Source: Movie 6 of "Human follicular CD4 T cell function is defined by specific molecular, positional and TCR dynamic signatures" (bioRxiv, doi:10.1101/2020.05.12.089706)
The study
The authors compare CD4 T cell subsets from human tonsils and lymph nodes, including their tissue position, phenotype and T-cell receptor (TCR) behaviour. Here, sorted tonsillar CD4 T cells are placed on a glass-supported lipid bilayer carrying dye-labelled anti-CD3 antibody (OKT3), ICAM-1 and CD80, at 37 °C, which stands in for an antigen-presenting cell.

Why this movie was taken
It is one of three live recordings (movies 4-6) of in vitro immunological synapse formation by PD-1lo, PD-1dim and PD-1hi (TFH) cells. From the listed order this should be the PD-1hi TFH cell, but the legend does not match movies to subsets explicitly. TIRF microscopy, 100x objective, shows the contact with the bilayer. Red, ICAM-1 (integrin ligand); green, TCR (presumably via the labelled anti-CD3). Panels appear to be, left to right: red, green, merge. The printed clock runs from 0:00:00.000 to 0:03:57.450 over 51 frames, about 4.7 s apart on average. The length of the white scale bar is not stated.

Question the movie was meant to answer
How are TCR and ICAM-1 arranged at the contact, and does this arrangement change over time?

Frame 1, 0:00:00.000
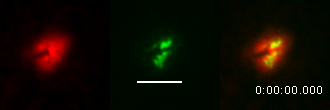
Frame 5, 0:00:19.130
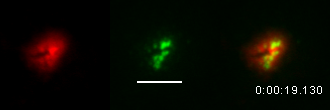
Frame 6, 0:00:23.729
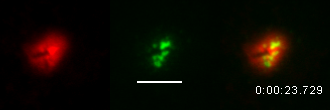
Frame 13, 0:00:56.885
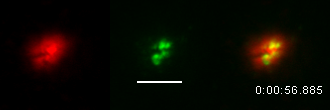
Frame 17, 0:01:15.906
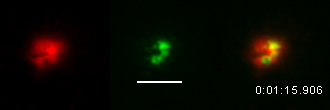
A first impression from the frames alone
LFA-1 keeps one fixed adhesion focus inside the TCR pattern while everything around it remodels (inverse of a bullseye). Seen: the densest ICAM-1 stays as a compact wedge in nearly the same place from 0:00 to 3:57, while TCR clusters merge, split and bend around it and the contact margin changes shape. TCR ends as a '3'-like arc with the focus in its concavity. Known: ICAM-1 on a fluid bilayer is mobile and in many T cells goes to a peripheral ring around central TCR. Inference: the cell anchors a high-affinity LFA-1 cluster to stable actin, which may block or divert centripetal flow and set where TCR can go. This is more specific than 'no cSMAC', because the contact has an organiser of the wrong molecular identity. The focus looks close to display saturation, so its true strength and internal structure are unknown.

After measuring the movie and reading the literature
Bright adhesion spot beside stationary T-cell receptor clusters
In one of three filmed T cells, the adhesion molecule ICAM-1 stays densest in a single near-central spot for about four minutes, but the T-cell receptor clusters beside it stay almost as still and overlap the spot, so nothing shows that the spot organises them.

First, what could not be tested. Whether the ICAM-1 spot is an LFA-1 anchor, a bilayer defect or a bystander needs bare-bilayer frames, actin, active LFA-1 or SRIC, and none exists for this movie. The finding rests on one cell of three filmed.

A T cell touching a fluid bilayer often sweeps its receptors to the centre and leaves LFA-1 with ICAM-1 in a ring. The first reader saw the reverse: a fixed ICAM-1 focus with TCR remodelling around it, and proposed that the focus sets where TCR can go.

The focus is seen. One ICAM-1 maximum persists, moving 2.9 px net with 1.1 px scatter. It stands at twice the next peak, against 1.07 and 1.24 times in the other cells. Clipping affects early frames, but the peak stays put in almost unclipped late ones. At frame 1 it is not yet the leading filtered peak.

The contrast that made it interesting fails. The upper and lower TCR patches move 3.6 and 4.5 px, and over 45 frames the fine TCR pattern keeps a correlation of 0.62 against 0.34 for ICAM-1. What changes most is ICAM-1 outside the focus and the margin. The focus is near-central and shares 45% of its pixels with the brightest TCR, against 10% by chance. The same analysis detects true exclusion in movie 4 (-0.49).

Some measurements favour the first reader. The focus is marginally the steadiest object, and a shallow TCR dip develops there late (local correlation +0.26 to -0.28). One goes against my own reading: the other two cells shrink more, yet acquire no sharp focus, so contraction alone cannot explain it.

The simplest reading, which is inference at about 55%, is a synapse that did not segregate its receptors, with ICAM-1 densest near the middle. Neither other movie repeats a sharp focus: movie 5 has a broad filled centre, movie 4 the classical arrangement. Subset identity is itself inferred from movie order, so nothing is claimed about TFH cells in general.

The paper already reports that TFH clusters fail to reach the centre and that TFH recruits more ICAM-1. It plots mean ICAM-1, not its arrangement, and Fig 5A marks no such focus. The nearest known work is non-centralised, nearly static TCR on immobile ICAM-1; ring-less synapses are also known in Th2 cells. What remains new is one cell with an unusually steady ICAM-1 maximum. Counting such foci across many cells, with actin and SRIC, would settle its worth.

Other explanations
1. LFA-1 anchor that stops or diverts flow (first reader), about 15%. For: little TCR movement; spot marginally steadiest; late TCR dip; active LFA-1 raised in TFH; engaged ICAM-1 slows actin and immobile ICAM-1 blocks TCR centralisation elsewhere. Against: TCR overlaps the spot; TCR is nearly as still, so cause cannot be ordered; no deflected cluster was identified (microclusters were not tracked individually). Needs actin and active-LFA-1 imaging: not available.
2. Bilayer defect or ICAM-1 aggregate under the cell, about 12%. For: near-fixed in the glass frame. Against: drifts 2.9 px in broadly the same direction as the upper TCR patch. Needs bare bilayer before or after contact: not available.
3. Membrane geometry or ICAM-1 held just above the bilayer, about 10%. Needs SRIC: not available.
4. Clipping or display artefact alone, about 5%. Against: peak persists in nearly unclipped late frames. Clipping does affect the early wedge outline.

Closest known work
Nearest: PMC12993941 (passages read). T cells on immobile ICAM-1 make multifocal synapses, LFA-1 and actin throughout the interface, TCR clusters relatively static. Same: static, non-centralised TCR with a filled LFA-1/ICAM-1 contact. Differs: ICAM-1 was immobilised; no single focus in the passages read. Left as new: only one cell in which a single ICAM-1 maximum is steady for 4 min on a bilayer described as mobile.
PMC5778112 (passages read): LFA-1 or VLA-4 engagement slows actin flow in primary human CD4 blasts. Same: a plausible drag mechanism. Differs: no central focus, no TFH.
PMC5638602 (passages read): only 9-11% of Th2 cells form an ICAM-1 ring. Same: no bullseye in a helper subset. Differs: mouse Th2; no focus followed in time.
PMC3421155 (passages read): Myh9 knockdown prevents pSMAC and cSMAC consolidation. Same: unsegregated synapse. Differs: perturbation, larger contact.
PMC5376635 (passages read): arrested ICAM-1 lies outside, often close to, the cSMAC. Same: stable ICAM-1 near TCR. Differs: single molecules, mouse cells, cSMAC present.

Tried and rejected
- TCR/ICAM-1 registration by shift search: optimum at or near the search edge and different by region. No consistent offset to correct, and no proof of alignment.
- Contact and TCR centroids: SDs all under 1 px, so centroid stillness does not single out the spot.
- Mid-TCR track: hopped to the upper patch, discarded.
- Positive control: in movie 4 the same high-pass correlation is -0.49 with its minimum at zero shift, so the measure detects exclusion.
- 'TCR steadier than ICAM-1 at 45 frames' holds in movies 6 and 5 (0.51 vs -0.33) but not movie 4 (-0.15 vs 0.08); not claimed as general.
- Angular TCR coverage: 8-11 of 12 sectors above half maximum, too permissive to prove an arc.
- Contraction as sole cause of the spot: rejected, since movies 4 and 5 shrink more without one.
- Micrometre scaling omitted; bar length not stated.

